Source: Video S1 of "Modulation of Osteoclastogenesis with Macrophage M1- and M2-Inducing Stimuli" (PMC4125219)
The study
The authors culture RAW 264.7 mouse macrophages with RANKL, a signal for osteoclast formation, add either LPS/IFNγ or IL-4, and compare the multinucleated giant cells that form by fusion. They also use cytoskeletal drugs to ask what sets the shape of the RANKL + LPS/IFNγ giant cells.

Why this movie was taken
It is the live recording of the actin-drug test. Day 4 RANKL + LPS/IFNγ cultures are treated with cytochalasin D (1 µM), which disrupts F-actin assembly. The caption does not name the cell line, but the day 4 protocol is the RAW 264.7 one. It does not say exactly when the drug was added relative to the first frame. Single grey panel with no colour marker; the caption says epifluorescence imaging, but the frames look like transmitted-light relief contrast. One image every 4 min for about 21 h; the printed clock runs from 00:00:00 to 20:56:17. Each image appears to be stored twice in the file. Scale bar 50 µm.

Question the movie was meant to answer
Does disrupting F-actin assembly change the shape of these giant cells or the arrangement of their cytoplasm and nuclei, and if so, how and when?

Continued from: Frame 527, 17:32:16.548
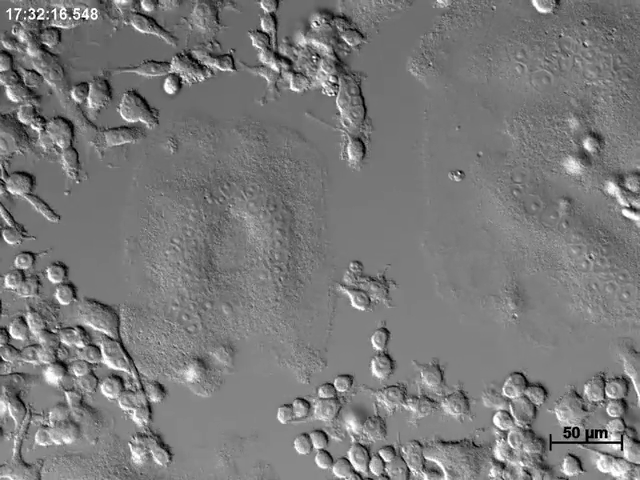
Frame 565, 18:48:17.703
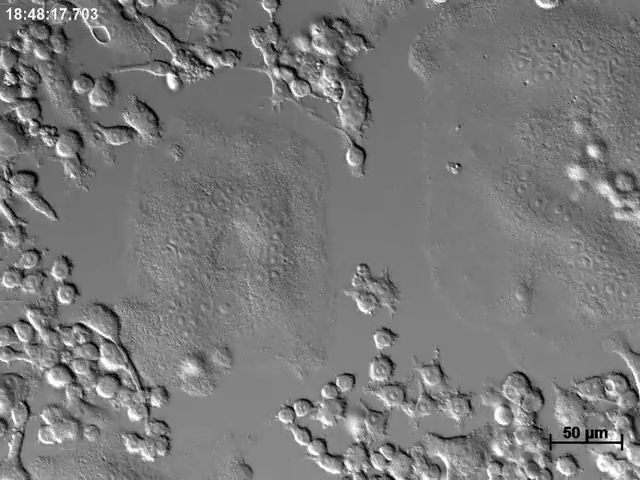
The main giant cell keeps its outer size but loosens its inner order. Nuclei in the left limb leave their column for a broader, looser group, and the clearing becomes a small, angular pocket. Organelles are probably flowing into the thin centre, so the tightening I described last time was temporary. Its margin is mostly steady, though the lower right corner thins and withdraws. The neighbour keeps its nuclear groups and smooth border.

Above them, the tailed macrophage rounds up, leaving only a thin strand to the elongated multinucleate cell, so that contact has not led to fusion. Near the main cell's upper left corner, a flat cell's process draws away from a small macrophage by about 18:24, while a wedge-shaped macrophage moves in to touch that macrophage and the giant cell's edge. Contacts therefore form and break without visible fusion. A nearby cell becomes beaded by 18:08, resembling apoptosis.

The lumpy cell at the spindle cell's tip becomes several round bodies, through division or separation of clustered cells.

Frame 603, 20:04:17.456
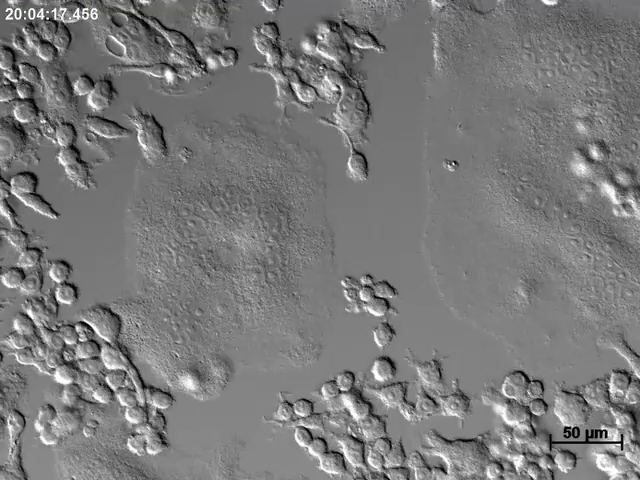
The main giant cell fills its thin centre with organelle-rich cytoplasm while keeping a partial nuclear ring. The clearing rounds into a small, faintly edged oval by about 19:12, then granules cover it by 19:28, and no clear pocket remains at 20:04. Nuclei still flank the filled centre in loose groups, so nuclear spacing does not require a visible clearing. Active positioning, perhaps by microtubules, or slow nuclear movement could explain this.

Its left lobe draws away from the spindle cell's process, mainly after 19:36, exposing substrate between them; this contact has therefore not ended in fusion. The lower right corner loses its point and becomes blunt. The neighbour straightens its bulging upper corner by 19:52 but keeps its nuclear chain.

Between the giant cells, the spiky macrophage cluster becomes a rosette of round bodies, by division, rounding or incomplete furrowing. Above, a vacuolated cell group spreads a broad, thin veil by 20:04, so membrane extension continues even this late.

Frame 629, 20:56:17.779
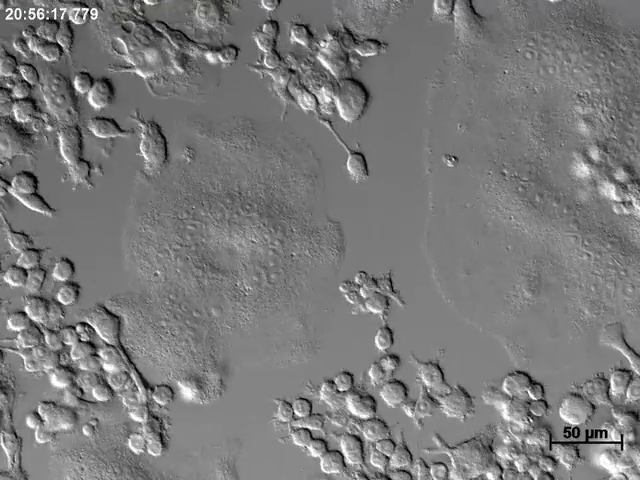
The main giant cell ends the recording still flat, at a little under 60% of its starting area, and rearranging its edge. A rounded lobe bulges from its right flank from about 20:32 to 20:40, while the lower left lobe narrows. Renewed lamellar spreading is probable, though pressure pushing out a weakened cortex remains possible. No clear centre reopens, yet nuclei still encircle the granular middle, supporting separate control of nuclear spacing and organelle exclusion. The neighbour keeps its nuclear groups.

Above, the elongated multinucleate cell rounds into a smooth sphere by about 20:40, stretching its strand to the tailed macrophage without fusing. It and a large round macrophage below the neighbour may be entering mitosis. Under the rosette, a round cell becomes two bodies by 20:56. The vacuolated group's large vacuole shrinks in the last 8 minutes, probably by discharge.

Overall, early retraction gave way to local remodelling. In the study's untreated recording, a giant cell also loses a quarter to a third of its area, but it keeps a wide clear centre with nuclei in the band and regains some spread. The filled centre is therefore a stronger candidate drug effect than the early retraction, though this compares very few cells.

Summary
These giant cells are macrophage syncytia, with nuclei and granular cytoplasm arranged around a smooth, probably very thin centre. At 00:00 the main cell is about 200 µm across. Its outlined area falls from about 39,000 to 28,000 µm² by 03:24, probably because contractile tension outlasts weakened adhesions, then slowly to about 23,000 µm² by 20:56. Organelles crowd inward, and between about 04:00 and 07:48 round, sharp-edged clearings open, join and close inside the main cell. The neighbour's clear centre fills with granules by about 07:20, while its nuclei form a diagonal chain.

From 08:48 the main cell's nuclei form a horseshoe around a softer, organelle-poor patch, which narrows, briefly sharpens near 17:20 and is filled by 20:04. Thin margins extend locally from about 12:00 without regaining area. Small macrophages spread and divide, some incompletely. One at the main cell's lower left edge probably fuses with it between 09:56 and 10:36: its nucleus passes into the giant cell and its emptied sheet then blends in. Actin function was therefore probably only partly blocked.

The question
The movie answers partly. In treated cultures, shape and internal arrangement clearly change. The main cell loses most of its spread area early, 04:24 shows the sharp-edged intermediate, and by 20:56 granular cytoplasm fills its centre and much of the neighbour's visible interior. Nuclei move inward but stay grouped, in a horseshoe at 09:52 and 14:48 that has loosened by 20:56. The cells do not collapse completely.

The study's untreated recording shows which part may be due to the drug. There, a giant cell also loses a quarter to a third of its area and later recovers some, but keeps a wide clear centre with peripheral nuclei throughout. Filling of the centre and lack of recovery are thus better candidates for actin effects than early retraction or sharpening. This rests on very few cells, actin is unlabelled, and drug timing is unstated.

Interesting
1. The main cell's sharp-edged clearings repeatedly open and close, notably between 04:00 and 07:48. They look nearly as smooth as bare substrate, and a strand remains where two join at 05:28, which favours real apertures. In endothelial cells, comparable apertures reseal by actin-driven membrane extension (PMC5490010). I am confident of the reversibility, less so of true holes. Membrane-labelled confocal or interference reflection imaging, with LifeAct, would decide.

2. Nuclear order outlasts organelle exclusion: nuclei surround the middle even after granules fill it at 20:04. Microtubules may space the nuclei, or they may simply move slowly. I am fairly sure of the pattern and unsure of the cause. Tracking labelled nuclei and microtubules, with and without nocodazole, would test this.

3. Division and probable fusion both continue under the drug. One rounded cell makes three bodies by 14:40, two of which rejoin by 15:20, so failed cytokinesis may make multinucleate cells without fusion. Confidence is good for that regression, and moderate for the fusion near 10:00 because a surface cell hides part of the nucleus's path. Histone and two-colour cytoplasmic reporters, with a dose series and washout, would test both.

